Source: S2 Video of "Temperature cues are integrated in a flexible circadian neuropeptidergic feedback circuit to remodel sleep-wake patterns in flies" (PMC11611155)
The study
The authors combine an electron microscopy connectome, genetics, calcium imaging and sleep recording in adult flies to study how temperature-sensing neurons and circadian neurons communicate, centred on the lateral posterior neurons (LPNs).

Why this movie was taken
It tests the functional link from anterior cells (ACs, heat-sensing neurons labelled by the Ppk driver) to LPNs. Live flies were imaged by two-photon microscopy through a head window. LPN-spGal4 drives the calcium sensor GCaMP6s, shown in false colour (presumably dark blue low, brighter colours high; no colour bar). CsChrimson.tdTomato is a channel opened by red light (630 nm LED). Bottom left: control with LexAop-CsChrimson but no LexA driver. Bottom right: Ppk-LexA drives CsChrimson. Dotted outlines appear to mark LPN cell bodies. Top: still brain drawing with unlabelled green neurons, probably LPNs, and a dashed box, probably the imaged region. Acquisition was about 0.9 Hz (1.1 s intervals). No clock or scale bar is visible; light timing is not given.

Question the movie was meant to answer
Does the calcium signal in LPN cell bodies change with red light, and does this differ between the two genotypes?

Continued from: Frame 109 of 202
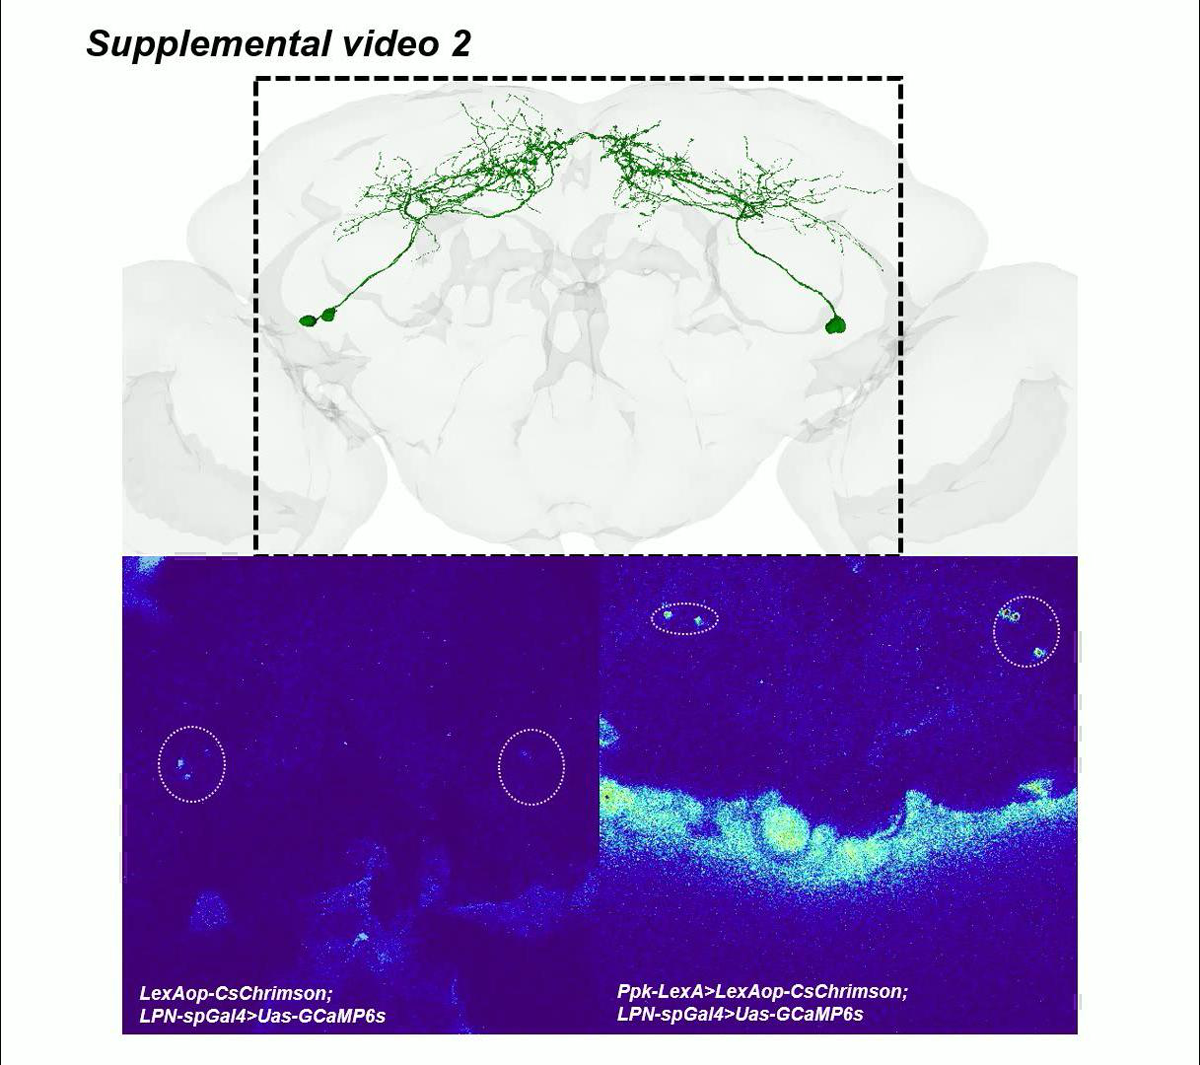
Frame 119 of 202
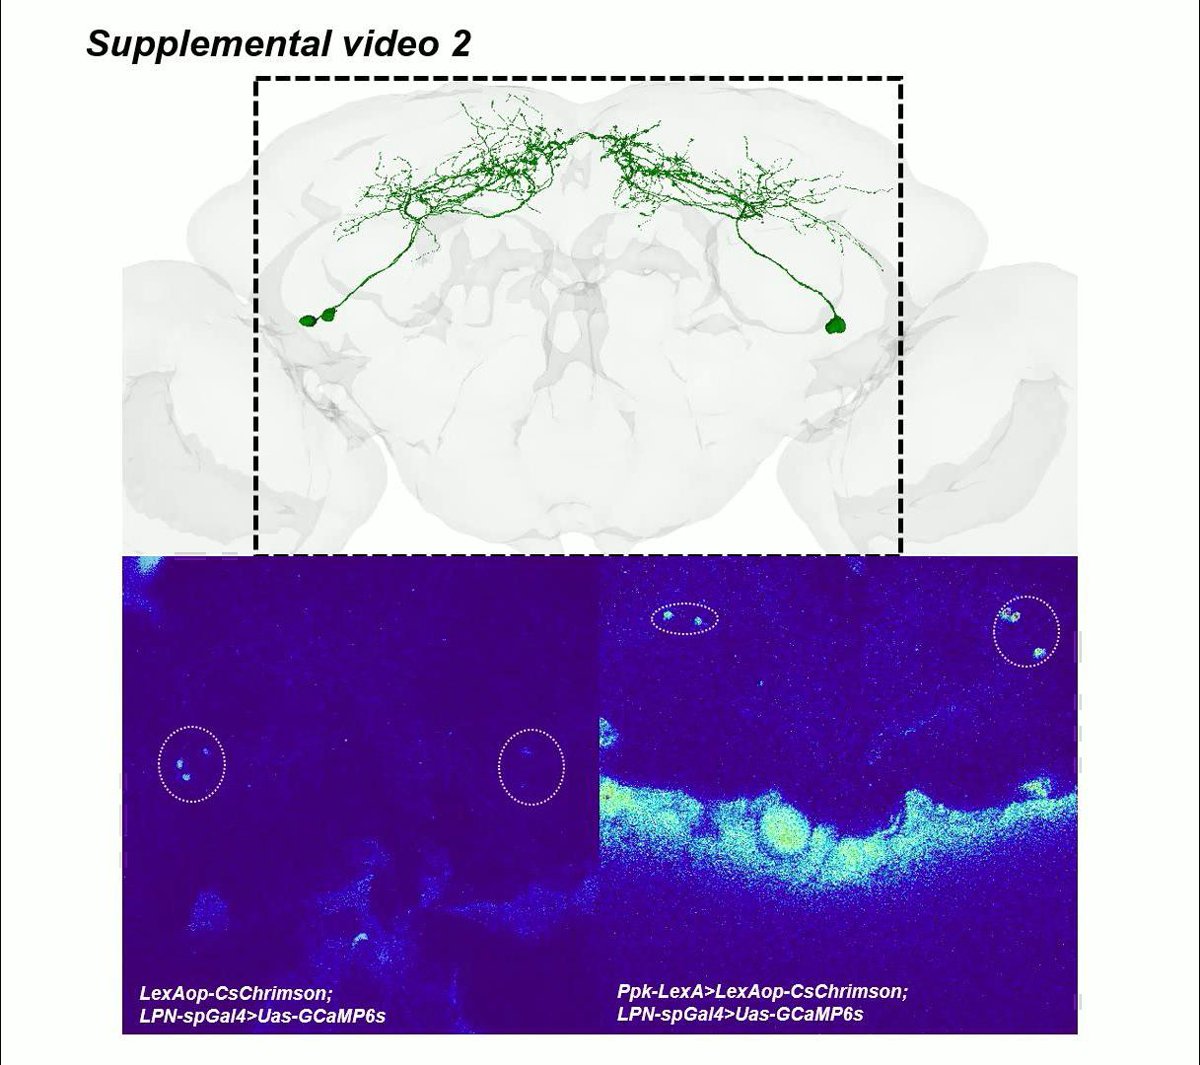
The LPNs of both flies stay near resting calcium with ACs undriven, and nothing looks like a delayed response or a rebound above baseline. In the Ppk-LexA fly, the two neighbouring somata keep roughly their earlier brightness and ring-like look, with rims that are patchier. Their companion looks a little more filled, while the opposite pair is essentially unchanged. These shifts are no larger than earlier flicker.

In the control, the pair that had dimmed partly recovers, and the third soma is easier to see again, while the lone cell opposite stays very faint. The group's reversal without any light shows how far LPN signal can wander by itself, through small movement or spontaneous activity, so single-cell changes of this size during the light cannot count as AC-driven excitation. What remains tied to the lamp is the top-of-scale core in two Ppk-LexA somata and the brightening of the control's lone soma.

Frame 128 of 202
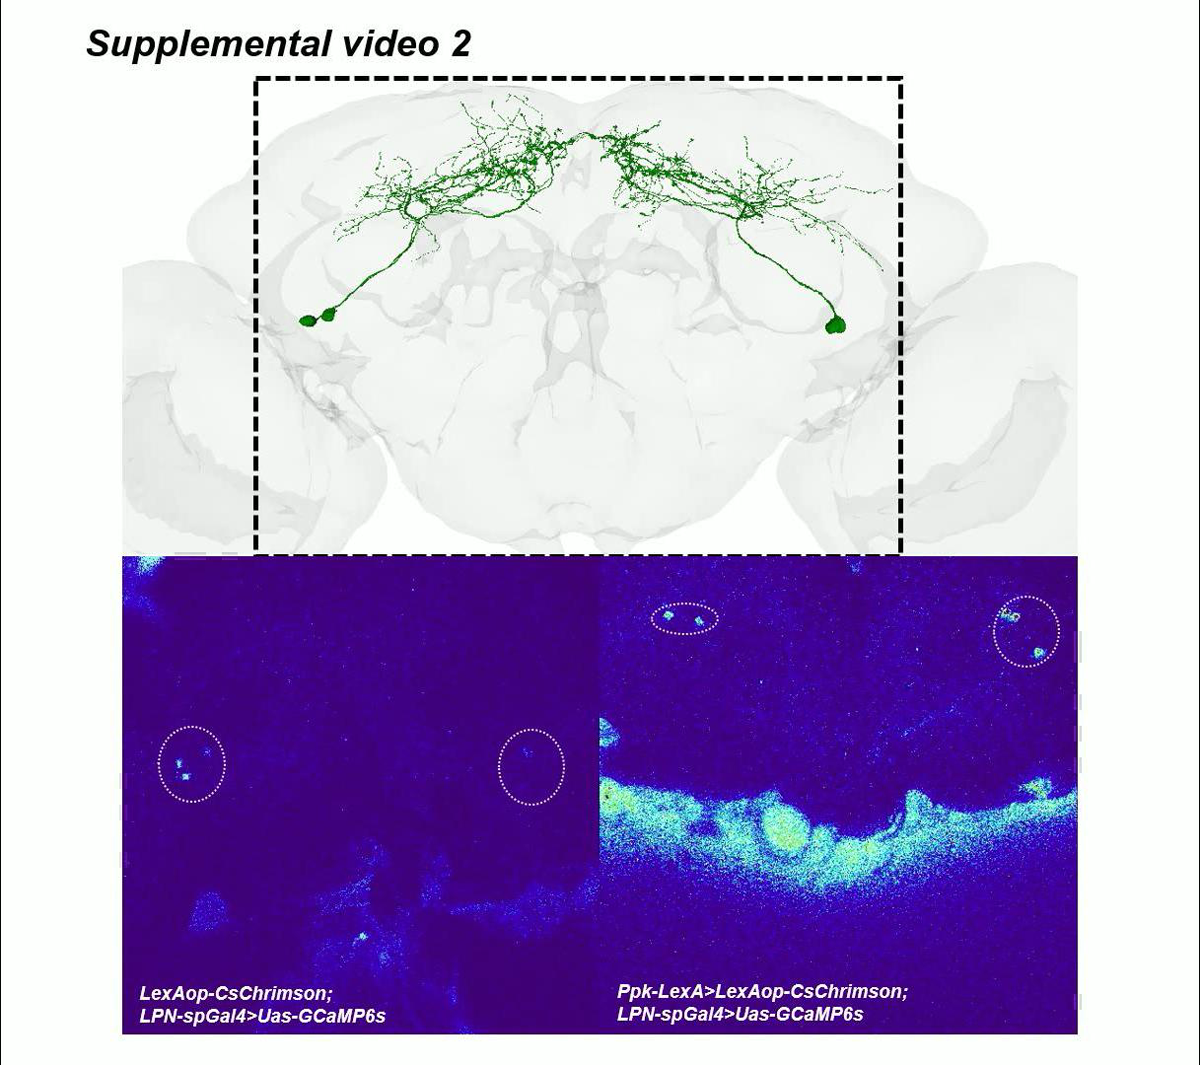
The LPNs of both flies stay near resting calcium, with no delayed rise while ACs lack imposed drive. In the Ppk-LexA fly, the two neighbouring somata keep their ring-like look, their companion remains at about the same level, and the opposite pair is at most slightly brighter. In the control, the brighter pair gains a little more, its set-apart companion holds, and the lone cell opposite is still barely detectable.

This is the fourth acquisition without light, about 3 to 4 s after it ended. A calcium tail lasting longer than that in the LPN somata looks unlikely, although signal hidden at the top of the display in two cells would be hard to follow.

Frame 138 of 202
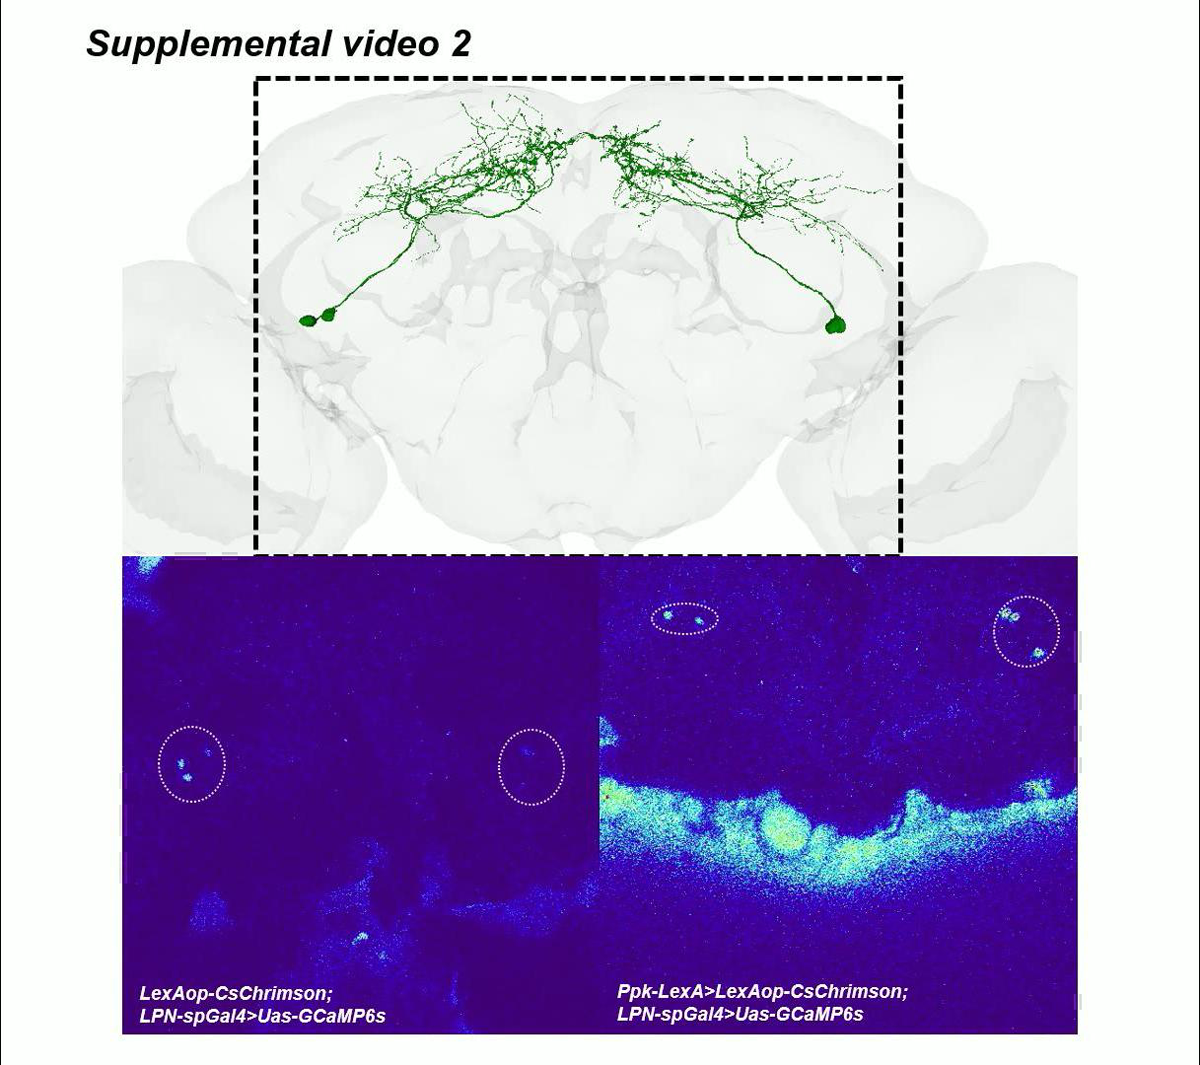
The LPNs of both flies remain at resting calcium, with no lamp bands and so no sign that ACs are being driven again. In the Ppk-LexA fly, all five somata keep about the same GCaMP6s level. The two neighbours look slightly more closed and even in their rims, without the top-of-scale cores displayed under red light. The control pair and its dim companions hold their levels.

The quiet period is now about as long as the light period, roughly five acquisitions each. That makes a spontaneous rhythm somewhat less likely as the cause of the changes seen under the lamp, but the sample is short. It cannot separate AC excitation from a response to light itself or from an effect of the lamp on the recording. A second light period, if one follows, would test whether the same Ppk-LexA cells rise again and whether the control's lone soma does too.

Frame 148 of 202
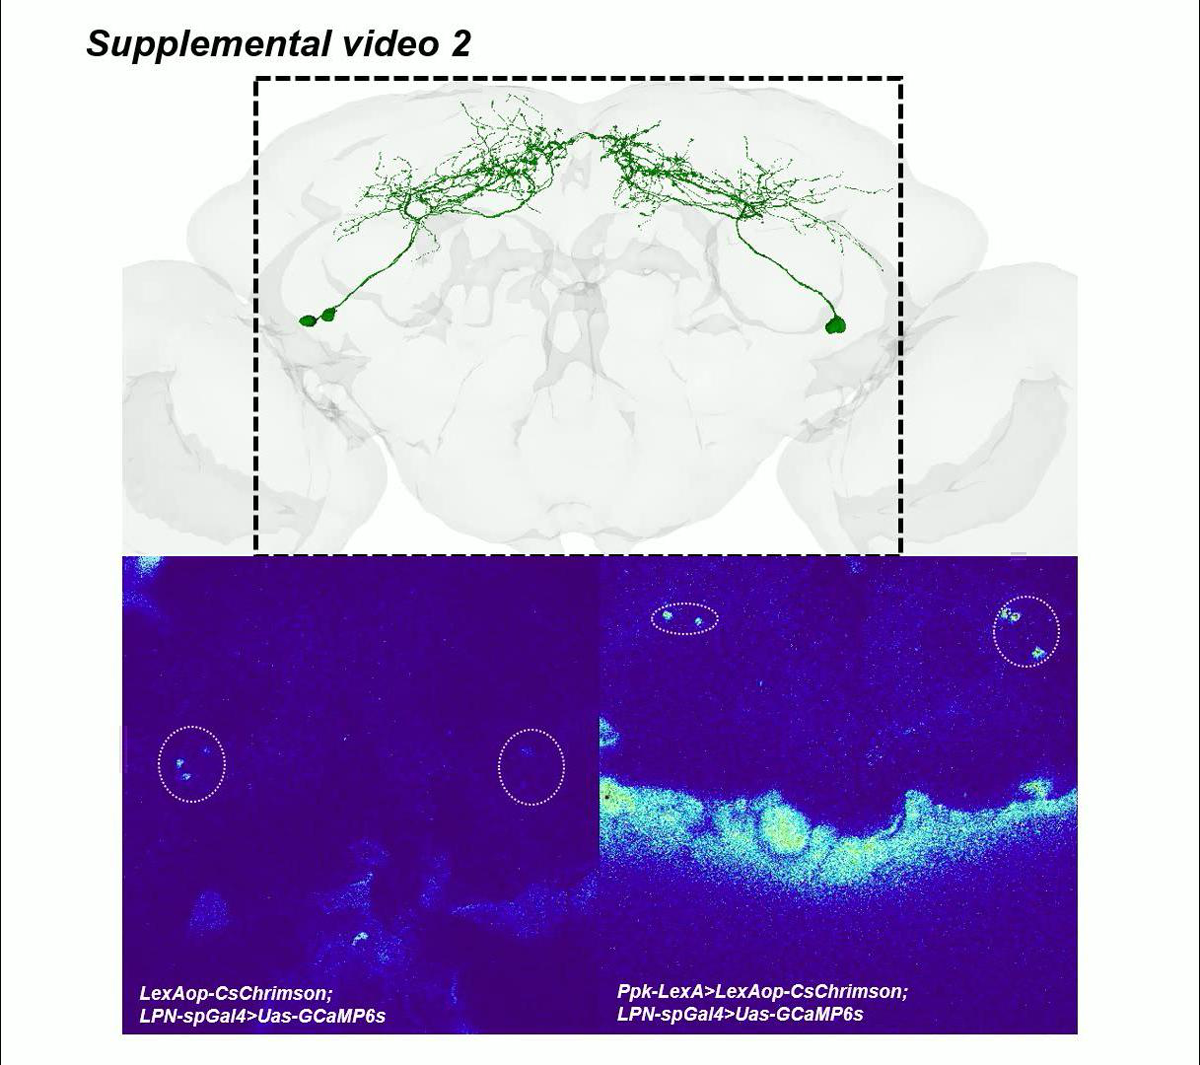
The LPNs of both flies stay at resting calcium, and with no lamp bands there is still no sign that ACs are being driven again. In the Ppk-LexA fly, the two neighbouring somata keep ring-like signal, slightly patchier than before, and their companion and the opposite pair hold their levels. The control's brighter pair dims a little, within its earlier wandering.

At about 1.1 s per acquisition, the light covered five acquisitions, roughly 5 to 6 s, and about 5 s have passed since it ended. The lamp-linked changes appeared and went within about one acquisition. For GCaMP6s a loss that quick is possible after modest firing but fast after strong firing, so an effect of the lamp on the recording remains a rival to calcium in both flies.

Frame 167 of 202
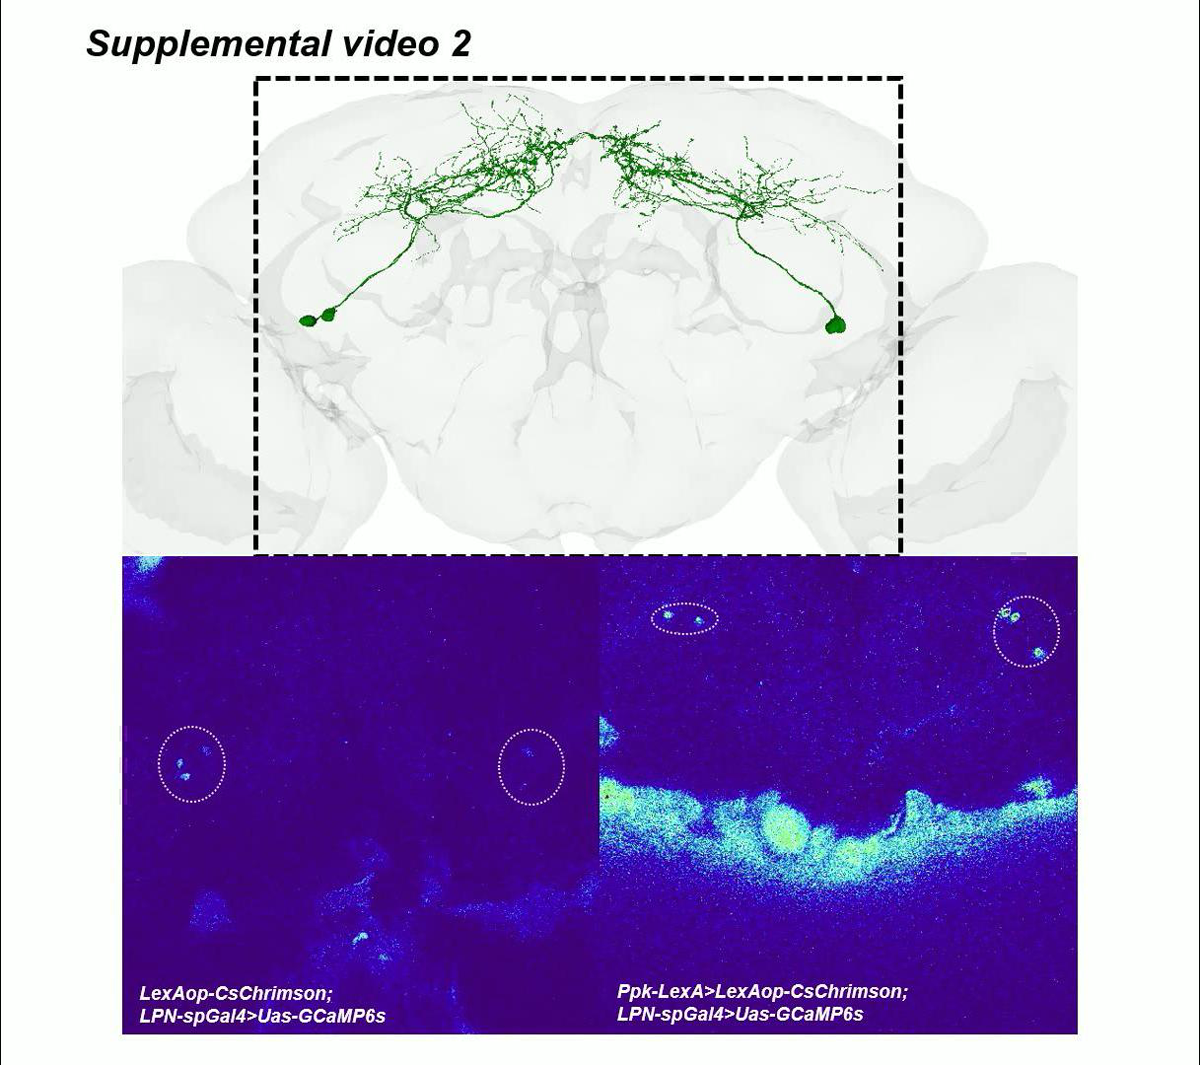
The LPNs of both flies remain near resting calcium, and no new lamp bands indicate that ACs are being driven again. In the Ppk-LexA fly, the two neighbouring somata show clearer ring-like outlines, without the top-of-scale cores displayed under red light. Their companion looks a little more ring-like, and the opposite pair stays at about its earlier level. The control LPNs show only small flicker, and the lone soma on the fainter side is still barely detectable.

The Ppk-LexA brain shifts very slightly over the same interval, so the clearer outlines probably come from movement or focus rather than a change in firing. With the signal flat about 7 to 8 s after the light, a late, slowly building effect of AC drive on the LPN somata looks unlikely on this time scale, although activity confined to the neurites would be missed here.

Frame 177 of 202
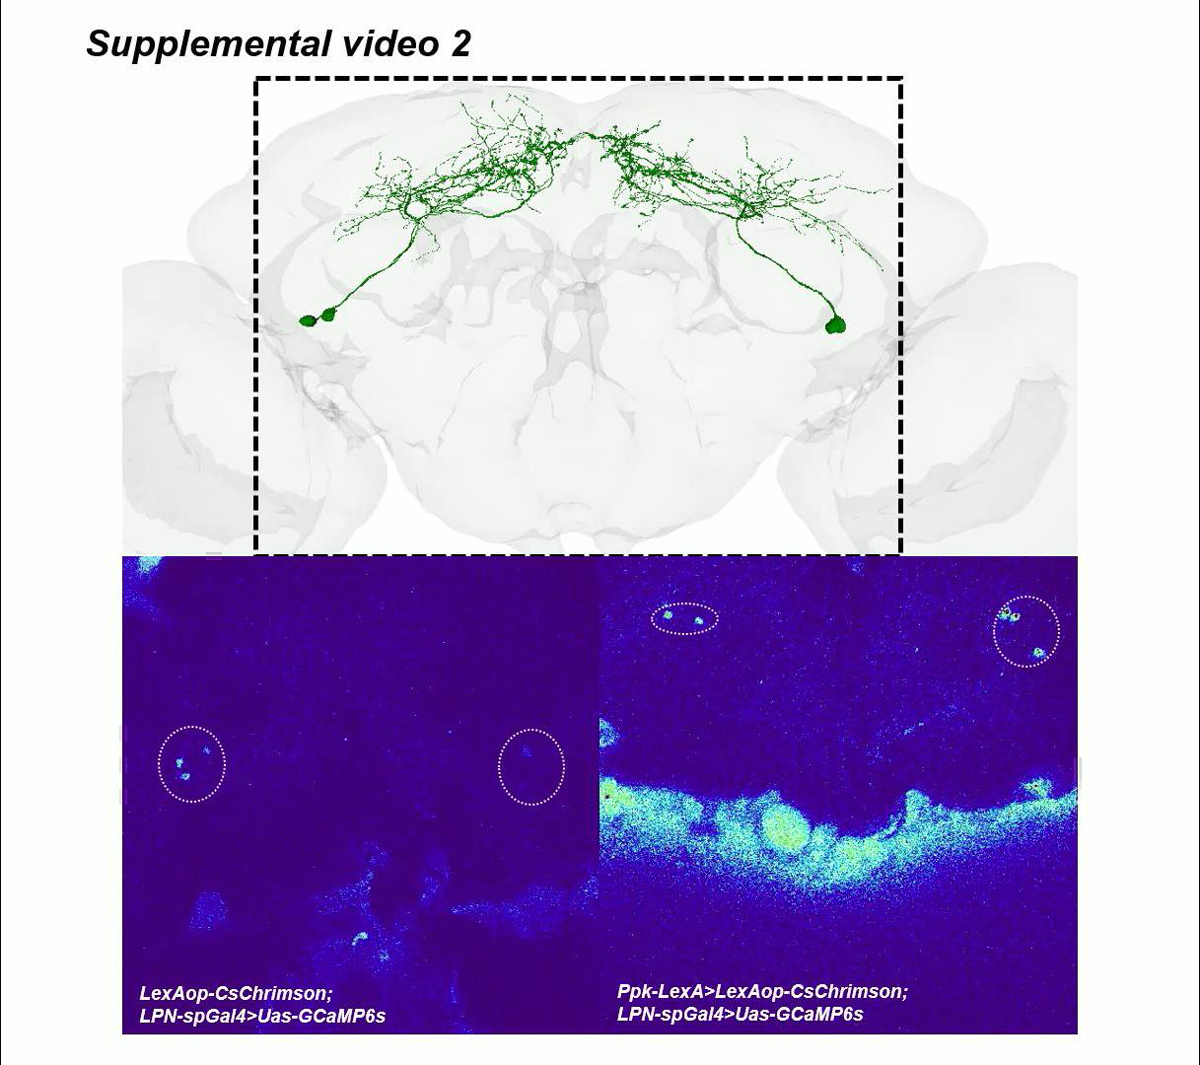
The LPNs of both flies stay at resting calcium, and with no lamp bands there is still no sign that ACs are being driven again. In the Ppk-LexA fly, the two neighbouring somata keep their ring-like signal, a little patchier than before, while their companion and the opposite pair hold their levels. In the control, the brightest soma and the one set apart from the pair gain slightly, which repeats their earlier wandering, and the lone cell opposite remains barely detectable.

A faint, broken streak between the LPN somata and the bright tissue in the Ppk-LexA fly looks slightly sharper. It could be a fine process, but its identity is unknown, and a small focus shift explains the change better than activity. The continued quiet gives no new test of AC excitation; it only shows that the light left no visible after-effect in either fly's LPN somata about 8 to 9 s later.

